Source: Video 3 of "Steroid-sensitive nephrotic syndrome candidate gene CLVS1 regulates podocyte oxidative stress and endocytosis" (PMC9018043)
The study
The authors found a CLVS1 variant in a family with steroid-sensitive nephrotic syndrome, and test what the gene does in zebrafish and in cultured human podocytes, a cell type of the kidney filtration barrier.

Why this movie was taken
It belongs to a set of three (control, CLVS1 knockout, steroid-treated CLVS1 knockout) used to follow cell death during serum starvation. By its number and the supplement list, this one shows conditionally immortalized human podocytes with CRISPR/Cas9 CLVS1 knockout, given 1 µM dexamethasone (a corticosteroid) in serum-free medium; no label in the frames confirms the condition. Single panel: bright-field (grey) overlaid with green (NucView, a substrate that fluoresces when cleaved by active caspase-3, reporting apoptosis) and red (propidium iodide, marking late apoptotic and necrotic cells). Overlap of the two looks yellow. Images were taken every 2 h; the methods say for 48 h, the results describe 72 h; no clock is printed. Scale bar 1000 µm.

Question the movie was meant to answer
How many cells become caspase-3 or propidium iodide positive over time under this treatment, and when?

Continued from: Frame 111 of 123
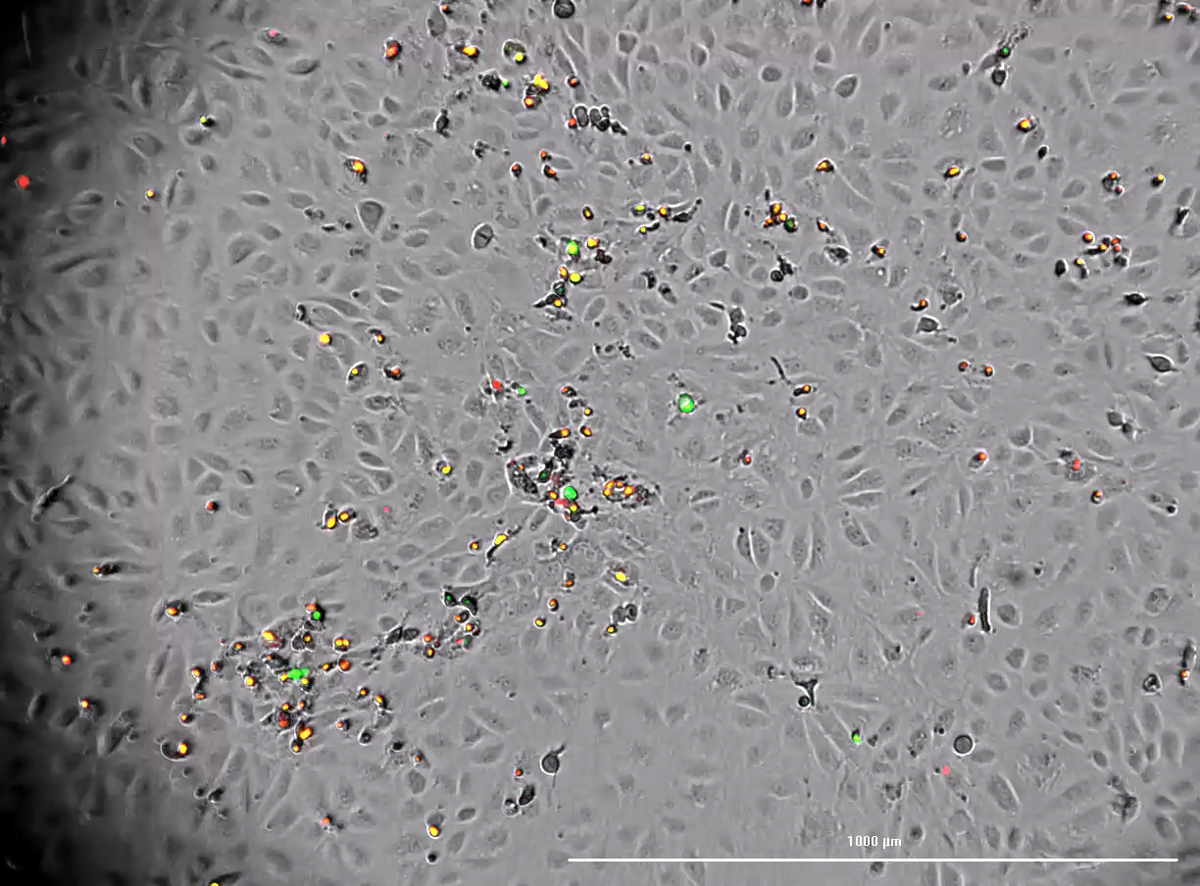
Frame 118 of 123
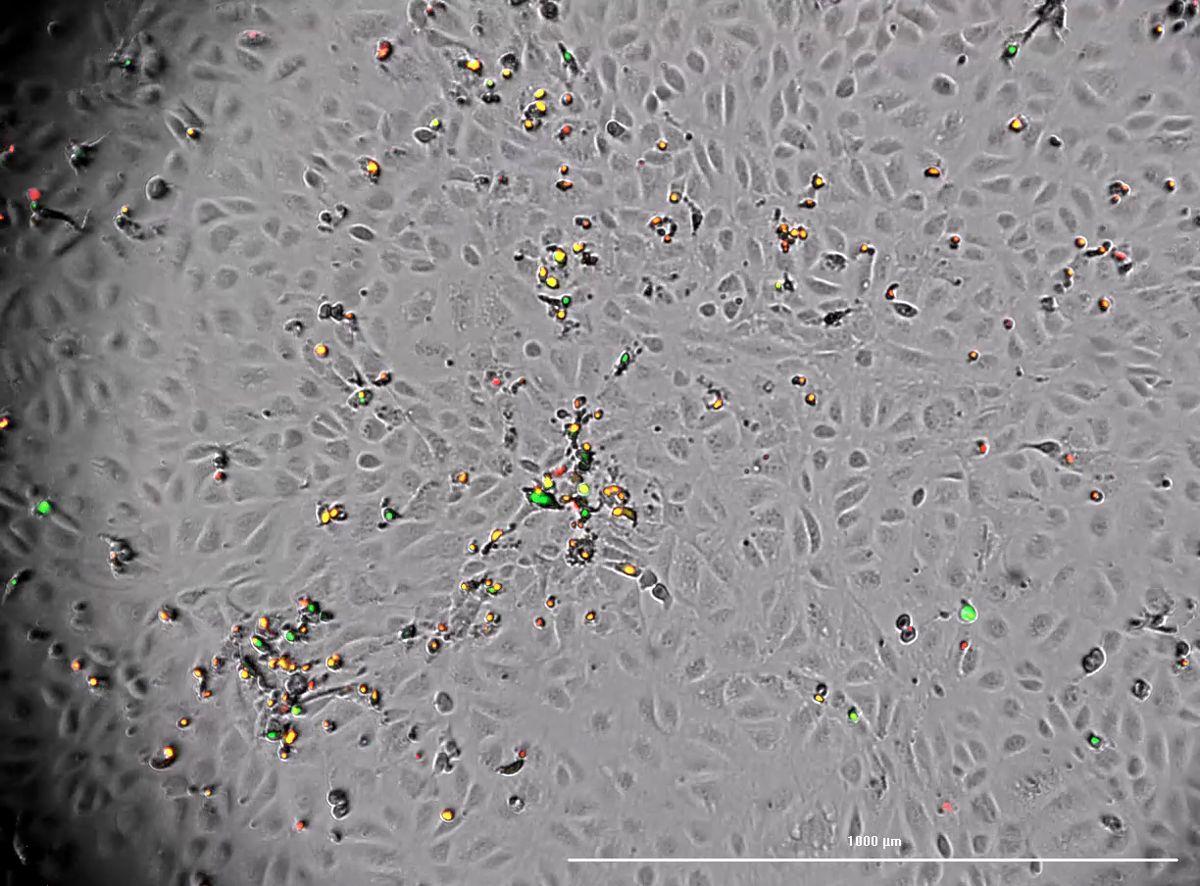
Podocyte death is now also appearing in the previously quiet upper part of the dim margin. Several spread cells there collapse into dark, branched bodies, and some show weak NucView signal at the next image. Two bodies positive only for NucView also sit farther along that margin. Clustering is therefore loosening, which suits a sheet-wide cause such as prolonged serum withdrawal, though local stress is not excluded.

Most deaths keep the known timing. The large NucView sphere right of centre shrinks to a dual-labelled remnant within about one imaging step (roughly 2 h). The shrunken, unlabelled cell toward the lower edge gains NucView signal and then both dyes over two. The weakly labelled round pair also becomes mostly dual-labelled, confirming that it was dying. A dark strand that had just contracted beside a corpse gains a faint NucView spot, then condenses into a bright NucView sphere, so collapse, caspase activation and rounding took only about 4 h.

At the central cluster, an angular, contracted cell is strongly NucView-positive and still excludes propidium iodide one image later; the lone low cell has admitted only part of its dye. Most of the sheet survives.

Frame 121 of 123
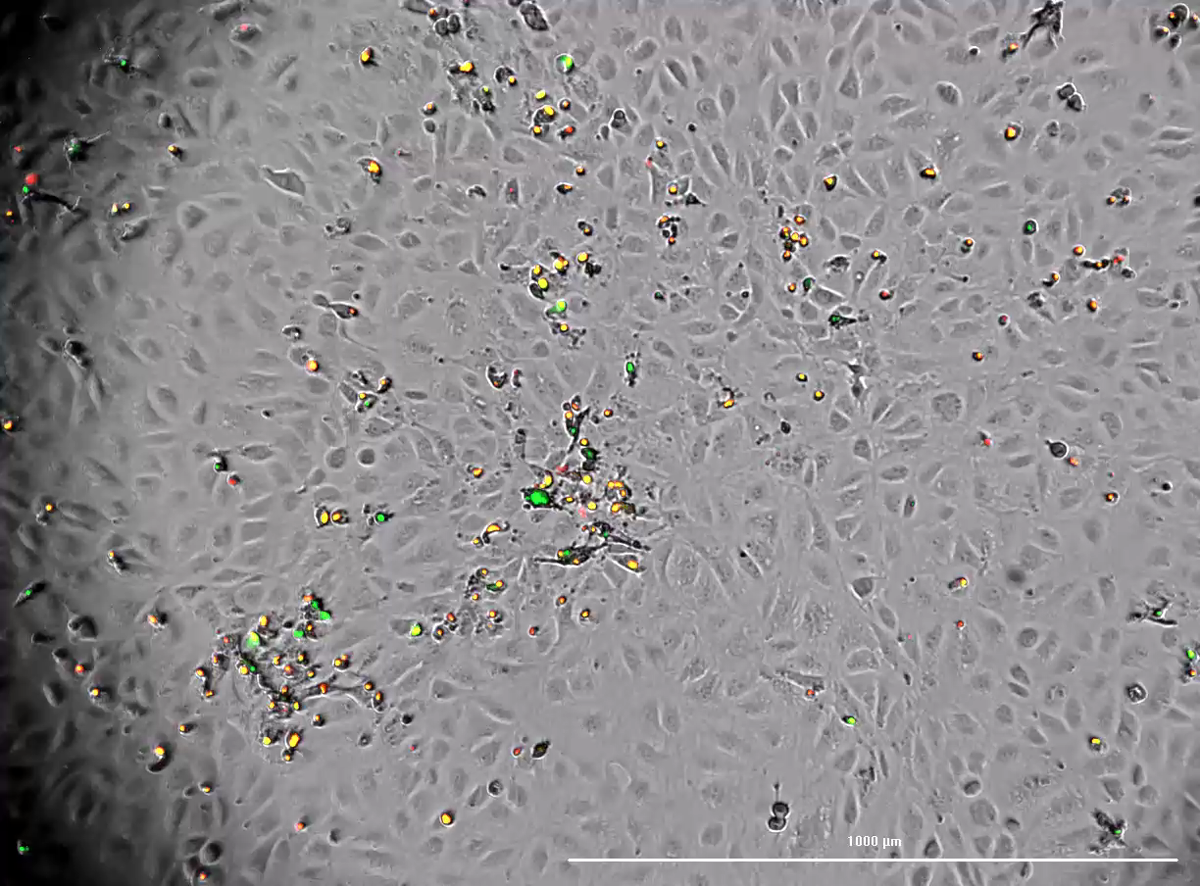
Podocytes are still entering apoptosis as the movie nears its end, so death has not levelled off. Large NucView-only spheres near the dim margin and right of the lower centre shrink to small dual-labelled remains within about one imaging step (roughly 2 h at the stated spacing).

Cells already collapsed supply the next deaths: a retracted cell beside a corpse near the dim margin, a dark strand right of the upper centre and blebbed cells near the far edge all gain NucView signal. These scattered activations further favour a sheet-wide stress. Membrane failure remains uneven: the angular central cell rounds but still excludes propidium iodide.

The lower round pairs vanish without labelled remains at their sites, consistent with respreading or division, though detachment is possible. Labelled objects have risen from 25 to about 177, though fragmentation inflates such counts. Over the same time the companion control field goes from 15 to about 335 and the untreated knockout field from 34 to about 767. Death is thus far lower here than in untreated knockout cells, as a steroid survival effect would predict; dexamethasone also reduced toxin-induced apoptosis in cultured mouse podocytes [PMC3655450]. One field per condition, not scaled to cell number, cannot prove it.

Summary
Human podocytes, listed as CLVS1-deficient and dexamethasone-treated, die one at a time in serum-free medium while most of the sheet stays attached. The movie holds 37 distinct images, so at 2 h spacing it spans 72 h rather than 48 h; the times below rest on that inference.

Typically a cell retracts and blebs, caspase-3 cleaves NucView, and the plasma membrane then fails and admits propidium iodide, usually 2–6 h later. Some cells lag: one low in the field was NucView-positive from about 42 h (frame 71) and began to admit propidium iodide only around 64–68 h (frames 108–114).

Early deaths are sparse. Caspase activation picks up around 40–46 h (frames 68–78), and dual-labelled remains build up in clusters by 56 h (frame 94). By 72 h (frame 121) deaths have spread across the field and are still starting. Other round cells divide: several show a metaphase plate and are replaced by spread cells, often a pair, in the next image. Some plateless round cells proved to be dying.

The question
Largely answered for this field. Labelled objects rise from 25 at the start to about 43 at 22 h (frame 38), 61 at 40 h (frame 68), 116 at 56 h (frame 94) and 177 at 72 h (frame 121), without a plateau. NucView-only objects stay few, 1–14 until a last rise to about 22, because most soon gain propidium iodide. Dual-labelled remains go from 2 to about 132 and account for most of the increase, while propidium iodide-only objects stay near 20.

Measured the same way, the companion control field rises from 15 to about 335 and the untreated knockout from 34 to about 767. In these fields CLVS1 loss goes with more death, and steroid treatment with nearly five times less gain than in untreated knockout cells, below even the control. Objects are not cells: dying cells fragment, corpses persist and crowded ones merge. Replicates and normalization to cell number are needed before the difference can be credited to the gene or the drug.

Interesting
1. Podocytes often collapse and bleb hours before NucView signal appears. Contraction may begin upstream of caspase-3, or the dye may report late. The order is well supported, the cause is not. A caspase-3 FRET sensor, with caspase or ROCK inhibitors, imaged every few minutes, would separate these.

2. Deaths gather near older corpses, especially near the lower dim margin and the centre. From 28 h on, new NucView-only bodies lie a median of about 85 µm from the nearest earlier labelled object, against about 110 µm for random positions, a modest excess that fragments could inflate. Dying cells might harm their neighbours, a local patch might be stressed, or remains might simply drift together. I am moderately sure of the clustering and unsure of its cause. Tracking cells, then ablating single cells by laser, would test it.

3. Most corpses at the start carry only propidium iodide, often in nuclei of near-normal shape, whereas late remains are mostly compact and dual-labelled. Early necrosis from handling may give way to starvation-induced apoptosis, but NucView fading or incomplete early loading could mimic this. My confidence is low to moderate. Preloading NucView, imaging before serum withdrawal, and adding caspase or necroptosis inhibitors would help.

